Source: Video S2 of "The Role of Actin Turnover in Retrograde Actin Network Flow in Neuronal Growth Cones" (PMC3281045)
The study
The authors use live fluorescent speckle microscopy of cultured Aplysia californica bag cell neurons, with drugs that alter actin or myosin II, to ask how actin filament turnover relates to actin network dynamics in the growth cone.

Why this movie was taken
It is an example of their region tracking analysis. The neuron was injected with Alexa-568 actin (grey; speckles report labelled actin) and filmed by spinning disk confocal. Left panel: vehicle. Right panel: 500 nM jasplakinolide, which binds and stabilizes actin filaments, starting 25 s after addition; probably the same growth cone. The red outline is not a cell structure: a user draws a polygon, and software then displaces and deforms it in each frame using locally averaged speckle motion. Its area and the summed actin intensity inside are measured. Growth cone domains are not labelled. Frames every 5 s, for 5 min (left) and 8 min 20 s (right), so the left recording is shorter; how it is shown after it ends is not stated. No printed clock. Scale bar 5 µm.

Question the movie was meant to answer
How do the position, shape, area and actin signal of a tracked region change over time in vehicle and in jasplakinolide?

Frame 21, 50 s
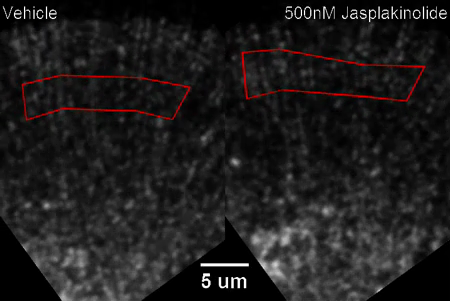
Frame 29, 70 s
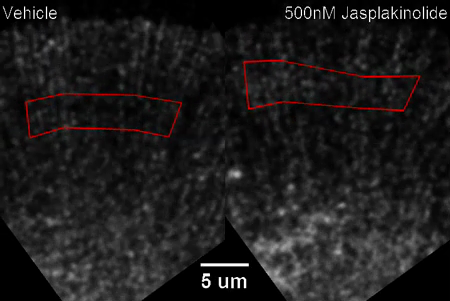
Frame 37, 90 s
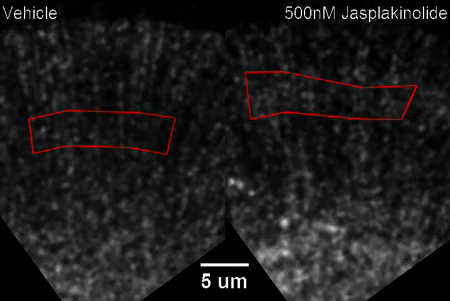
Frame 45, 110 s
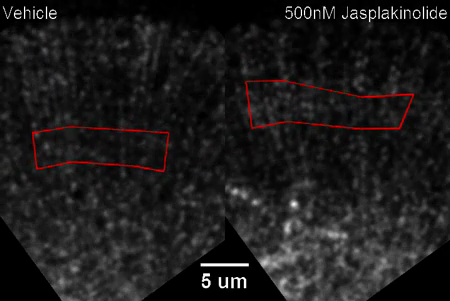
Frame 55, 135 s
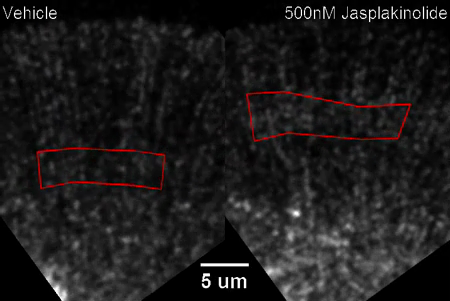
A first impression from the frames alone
Assembly may move from the edge into the lamella rather than simply fail. Two opposite changes occur together: the zone behind the edge dims to about a third, while the summed signal in a patch that follows its own network doubles by 500 s. Packing cannot raise a summed signal, so labelled actin appears to be added away from the edge. Jasplakinolide is known to promote nucleation as well as stabilize filaments, so nucleation throughout the lamella could compete with the edge for monomer. This makes relocation of assembly a rival to plain monomer lock-up. Thicker cytoplasm, focus, display scaling and new network admitted by the early outline lag could each explain part of the increase.

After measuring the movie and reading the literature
Tracked actin doubling is probably a display effect
In one drug-treated growth cone the tracked patch seems to double in actin signal while the edge dims, but the authors' own plot of that patch falls to about 80%, and a constant brightness missing from the movie display accounts for the difference, so this movie does not show assembly moving inward.

The test that would decide this, raw intensity with a volume marker or photobleaching in the moving frame, cannot be run from these files. The comparison that can be run, with the authors' own measurement of the same patch, goes against the claim.

Jasplakinolide locks actin filaments. If the edge empties while a patch riding inward gains labelled actin, subunits might be joining away from the edge. Both measurements are in the pixels, in one growth cone. The edge band falls from 22 to 6 grey levels. The patch shrinks to 0.60 of its area while its display sum reaches 1.94. The outline broadly follows the speckles.

Figure 4C-D tracks this very region. Its area matches mine, but plotted intensity falls to about 80%. Published intensity per area is a straight line in movie grey level in 2 of 2 panels, with nearly equal offsets, 103 and 106 levels (ranges 72-159 and 91-125). Restoring 105 levels turns end sums of 0.62 and 1.97 into 0.41 and 0.82, against published 0.40 and 0.81. The movie is a stretched view with a constant removed. "Packing cannot raise a summed signal" holds only when zero is true zero.

Elsewhere the edge empties again in Video S1, but 0 of 3 overlapping drug patches end doubled (0.99-1.32, peak 1.59). With blebbistatin added, 0 of 2 do (0.78-0.84, peak 1.49). Vehicle patches also rise transiently, up to 2.36, on entering inner regions.

Some measurements lean the other way. At 80-200 s the drug patch is 1.6-2.1 times brighter than its location was beforehand, so position alone does not explain it; stabilized network carried inward could. The drug panel gains 12% by 150 s before falling to 0.82. Two S1 patches end near 1.3. Methods say background was subtracted, so the constant should be cellular light clipped from display, yet S2 outside pixels are not flat zero. If Figure 4D kept background instead, the movie is nearer the truth, and thickness or out-of-focus light would still compete with assembly.

The paper's account is less depolymerization, continued transport, fewer edge barbed ends (Figure 7) and a collapsed monomer gradient (Figure 8). It shows no barbed-end data in drug-treated lamella, so assembly there is untested, not refuted. I put the display explanation at about 80%, some real gain of signal at about 15%, and relocated assembly at about 6% within that. Nothing biological is new beyond the source paper.

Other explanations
1. Assembly relocates to the lamella (first reader), about 6%.
For: display sum 1.94; display sums about 1.3 in 2 of 3 S1 patches; early panel rise; in-vitro nucleation by the drug (stated in paper); dense central filaments in EM.
Against: Fig 4D about 80%; pooled drug intensity 96.9% +/- 16.2% at 3 min, 7 regions, 2 growth cones; 0 of 5 patches in S1/S3 end doubled. Needed tests not available.

2. Fig 4D kept a background constant, so some of the rise is real, about 15% including rival 1.
For: same offset in both panels; fluctuating outside pixels in S2.
Against: Methods and Fig S2 describe per-frame subtraction. Even if true, thickness or out-of-focus light could explain the gain.

3. Thickness or out-of-focus light inward.
For: late match to pre-arrival brightness; dextran brighter in T and C (Fig 8A).
Against: poor match at 80-200 s. Contributor, not separable.

4. Outline lag.
Speeds agree within about 0.8 um/min, with my flow resolved only to about 0.6 um/min. The outline is slower than my flow in the first minute (3.30 vs 3.75). Cannot be excluded as a small contributor; unlikely to double the sum.

5. Monomer depletion and fewer edge barbed ends as the cause of edge dimming (the paper's account): supported by Figs 7L and 8, not tested in this movie.

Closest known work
- Nearest: PMC3281045 (opened; the source). Same region, same drug; edge depletion and central build-up reported; tracked intensity about 80%, explained by stabilization plus transport. Nothing biological is left as new; what is left is a mismatch between movie display and published curve.
- PMC2654150 (opened, passages): Xenopus XTC cells; jasplakinolide blocks cofilin and AIP1 binding while actin speckles persist. Single-molecule kinetics; no inward relocation in passages read.
- PMC5299216 (opened, passages): 3T3 lamellipodia; jasplakinolide slows bead movement and diminishes the actin network. No moving-frame intensity.
- PMC6611809 (not opened, abstract): jasplakinolide nucleates and stabilizes actin in vitro. Premise only.
Searches in checks returned no title or opening stating relocation; limited to open-access titles and abstracts.

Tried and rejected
- First polygon segmentation failed on broken outlines; replaced (overlay checked).
- A check top rows included label text; redone from row 24.
- First tracking in S1/S3: S3 patches expanded 2-5-fold at the cell edge and were discarded; S1 drug patch there ended at 1.07. Repeated in a check, where vehicle patches fall to 0.05-0.40, so the method detects loss.
- Outside-cell noise as a clipping test: S2 fluctuates, S1 hardly does; inconclusive.
- Location brightness as full explanation: fails at 80-200 s.
- S1 brightness drops unevenly around frames 220-240, weakening S1 sums. S3 vehicle patches saturate up to 55%.
- Fig 4D read by eye, about 1-2% error.

